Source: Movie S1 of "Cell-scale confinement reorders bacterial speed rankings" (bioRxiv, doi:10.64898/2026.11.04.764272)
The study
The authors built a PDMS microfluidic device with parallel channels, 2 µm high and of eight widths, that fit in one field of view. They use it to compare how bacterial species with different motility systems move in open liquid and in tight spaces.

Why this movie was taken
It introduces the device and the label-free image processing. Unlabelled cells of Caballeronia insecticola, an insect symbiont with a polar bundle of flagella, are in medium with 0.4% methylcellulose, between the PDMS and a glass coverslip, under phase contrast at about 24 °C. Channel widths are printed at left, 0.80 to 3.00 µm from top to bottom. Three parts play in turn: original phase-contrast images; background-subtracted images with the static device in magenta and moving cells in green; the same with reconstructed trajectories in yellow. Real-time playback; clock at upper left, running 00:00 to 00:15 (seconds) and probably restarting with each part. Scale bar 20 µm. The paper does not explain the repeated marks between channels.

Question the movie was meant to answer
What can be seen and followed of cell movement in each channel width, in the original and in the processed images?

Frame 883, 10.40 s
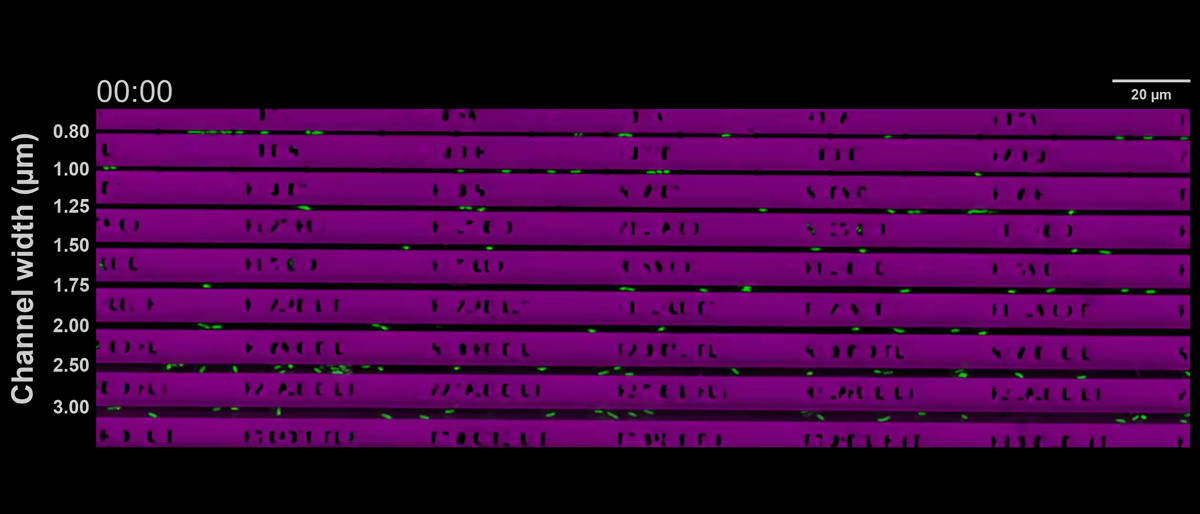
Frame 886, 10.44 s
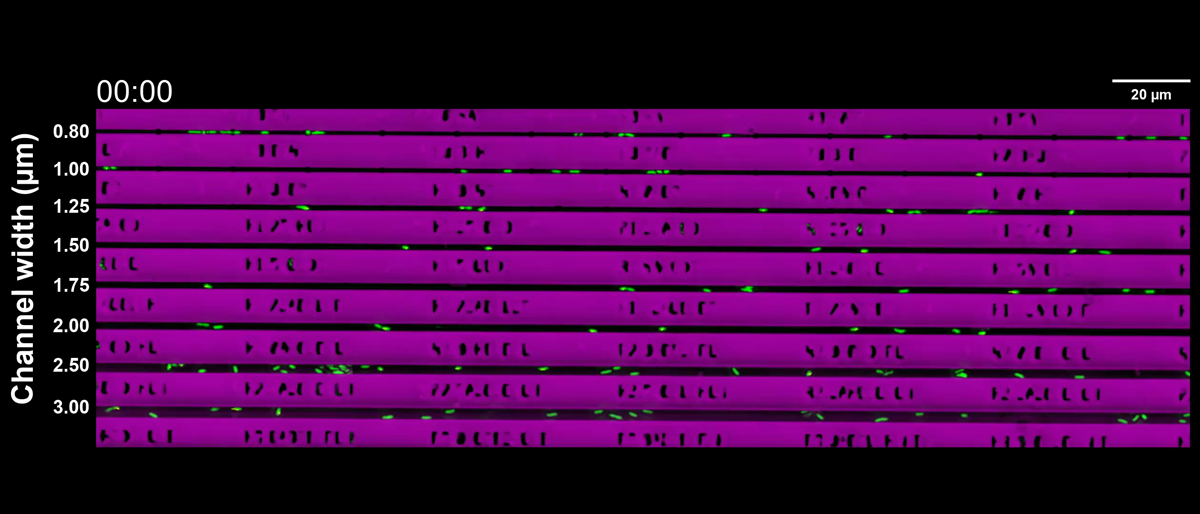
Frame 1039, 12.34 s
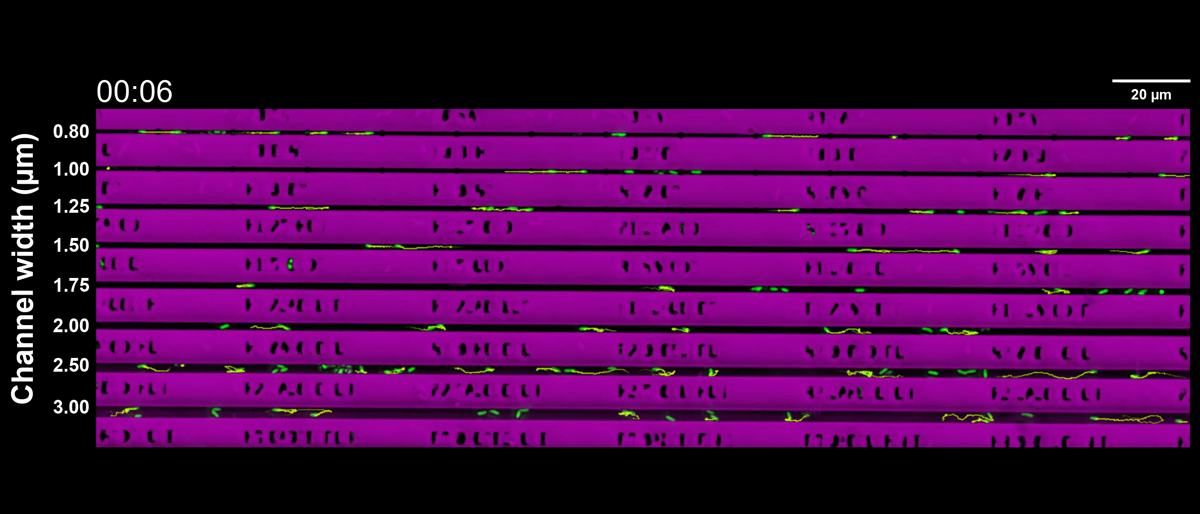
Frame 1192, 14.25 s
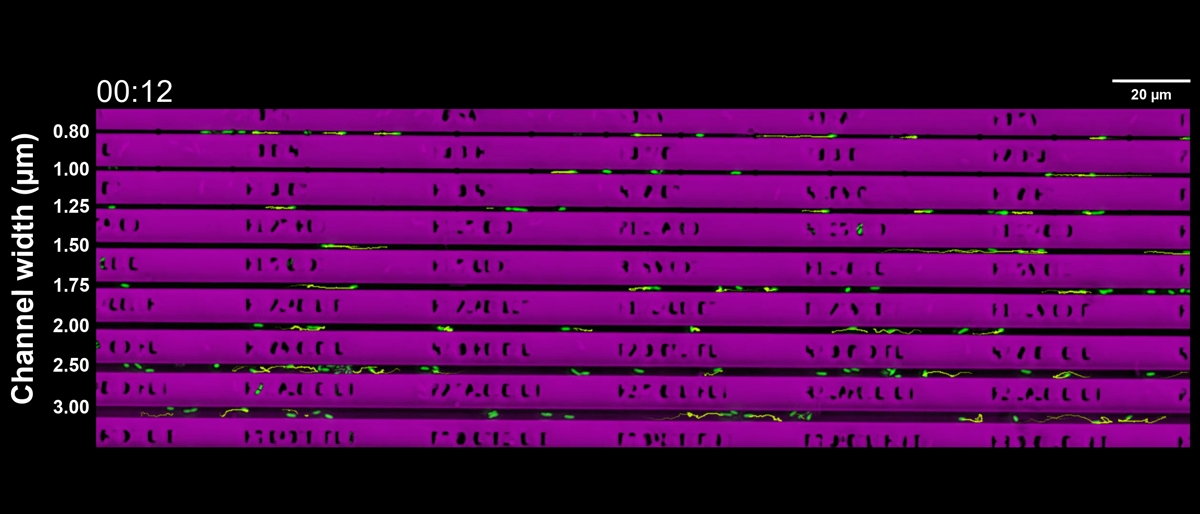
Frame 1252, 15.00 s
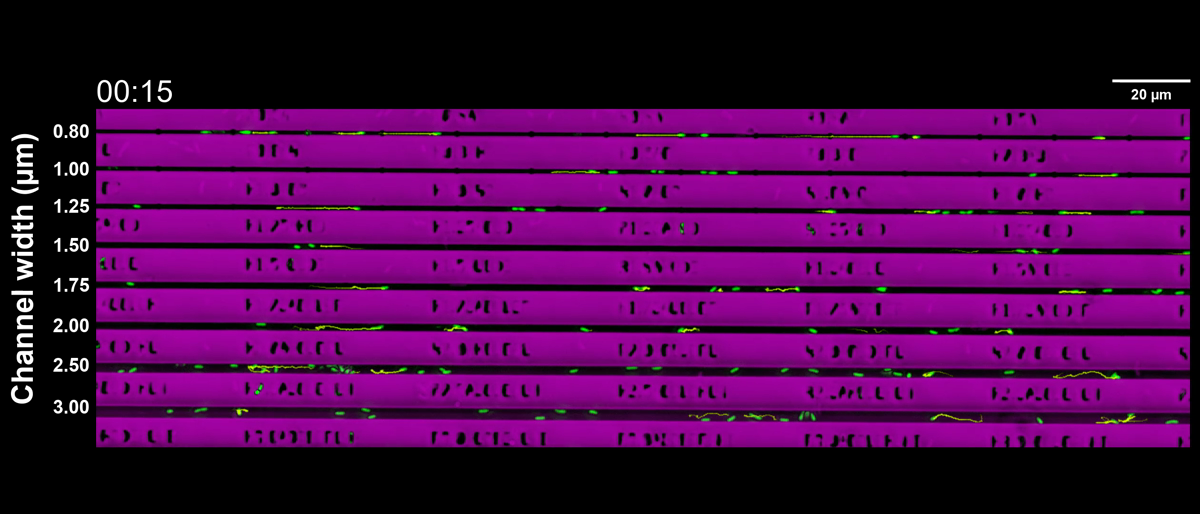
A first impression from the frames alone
One track contains a stationary knot, a smooth curved run, a second small knot and then a rougher zigzag run. The path stays within a few micrometres for seconds, then crosses smoothly toward the opposite wall and back at roughly 8 µm/s. It then forms a second compact knot, from which the cell leaves on a visibly more jagged and apparently slower path. Different textures on either side of a pause, in one cell and one channel, could mark a change in propulsion state (pushing, pulling or wrapped bundle) or a change in distance from the walls. Path texture might therefore reveal flagellar state without labels. The body also looks elongated or two-lobed at several times, so it may be another doublet.

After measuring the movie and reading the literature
A stop-and-go swimmer with no proven roughness change
One bacterium in the widest channel really does stop, run, stop and run again, but measuring its whole body does not show that the second run is rougher than the first, so the drawn path gives no evidence that its flagella changed state.

First, the limits. This is one cell in one recording, with 12-15 points per run at 8 Hz. Flagella are invisible, so the test that matters, labelled flagella at high speed, cannot be run. One roughness measure favours the reader.

Cell A in the 3.00 µm channel does linger, run, halt and run on in the same direction, in processed and original images. From processed frame 583 to 772 it is one isolated object of steady length, area and brightness, so both runs belong to the same cell. Earlier it sits in a crowd. The first knot is not stationary; the cell creeps about 2.5 µm back and forth. The second run averages 4.6 µm/s against 8.9, partly because of a 0.4 s halt; its moving parts make 6-7 µm/s.

The contrast between a smooth and a rough run is not shown. Lateral second differences are 0.184 µm in the first run and 0.143 in the second, and 0.203 and 0.160 in the original images. Turning is not larger, and the yellow line steps about equally often per pixel. Against this, the matched cubic residual is higher in the second run than in 4 of 4 overlapping windows of the first. Without the halt it falls inside the range of 9 shorter windows. The bootstrap ratio is 0.78 (0.38-1.75), so moderate roughening remains possible. Both runs are ordinary among 108 moving windows from this recording. The measure can separate legs: neighbour B differs nearly threefold, its slow leg being smoother.

Why the path looks jagged is inferred, not tested. The halt, the lack of a broad arc and whole-pixel steps may contribute. The drawn spot lies about 0.9 µm off centre in the second knot, but its offset is similar in both runs, so it cannot alone explain a contrast.

No flagellar switch is supported in A. In this species, switching between trailing and wrapped flagella was seen with reversal (PMC12820085), which A does not show between its runs; mode speeds overlap in the source paper. B reverses, compatible with that switch, but untested. Stops are common here, and motor pauses are known in P. putida. In this recording, cells far from the midline were not slower.

None of Figures 2-5 and S3 plots path texture. Neither of 2 other movies opened is an independent test. What remains is a real stop-and-go track, without a demonstrated texture change or anything shown to be new.

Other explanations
1. Change of flagellar state between A's runs. For: moving speed drops from 8.9 to 6-7 µm/s; cubic residual rises. Against: no reversal, whereas wrapping-unwrapping in this species was seen with reversal; published speed ranges of the modes overlap; texture not shown to change. Needs labelled flagella at high speed; cannot be run here. About 10%.

2. Different wall distance. For: both knots and run 2 lie in the upper part of the channel, run 1 crosses it. Against a simple wall-slows-cells rule: points far from the midline were faster (median 3.2 vs 1.9 µm/s), although points are pooled and not independent. Could shape the arc; about 10% as cause of a true texture change.

3. Identity swap. Under 3% for the two runs; possible before frame 583.

4. Neighbour B was meant (1 cell). It runs right at about 10 µm/s, stops about 3 s, returns left at 4.6 µm/s; the slow leg is smoother, 0.112 vs 0.312 µm, opposite to the claim. Push-to-wrapped would fit B but is untested.

5. Contact with neighbours. At knot 2 the nearest other cell was about 6 µm away; unlikely.

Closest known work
Nearest: PMC12820085 (opened), C. insecticola in 1-µm passages; labelled cells alternate unwrapped and wrapped on reversal. Same species; differs in using labels and in reversal, and no texture readout was found in the passages read.

PMC5711944 (opened): P. putida pushes, pulls or wraps; motor stops short and long in all modes; path curvature near a surface depends on mode. Same idea, other species, open liquid.

PMC6158295 (opened): H. suis modes in unlabelled cells with different trajectories and speeds; precedent for label-free signatures.

PMC13507449 (opened): mode detection from labelled flagella. PMC7214458 (opened): E. coli wobble and wall distance in tunnels.

PMC9021275 and PMC13188907: abstracts only.

Left as new: nothing demonstrated. A texture test of flagellar state in channels remains an untested idea.

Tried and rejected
- First crop missed the channel; first clock and scale-bar detection failed, redone.
- Whole-leg cubic residuals of unequal length (0.129 vs 0.119 µm) were replaced by matched windows, which favour the reader until the halt is removed.
- Pole-based roughness disagreed between ends (left-pole residual 0.197 vs 0.204; right 0.213 vs 0.081), so not used to decide.
- Spot offset as the explanation of the contrast: similar in both runs, so not sufficient. I withdrew the earlier label of display artefact.
- Run-pause-run population test: 3 pairs, p=0.12, inconclusive.
- B's spot offset may include another track; not used.
- Movie S2 is not an independent replicate.

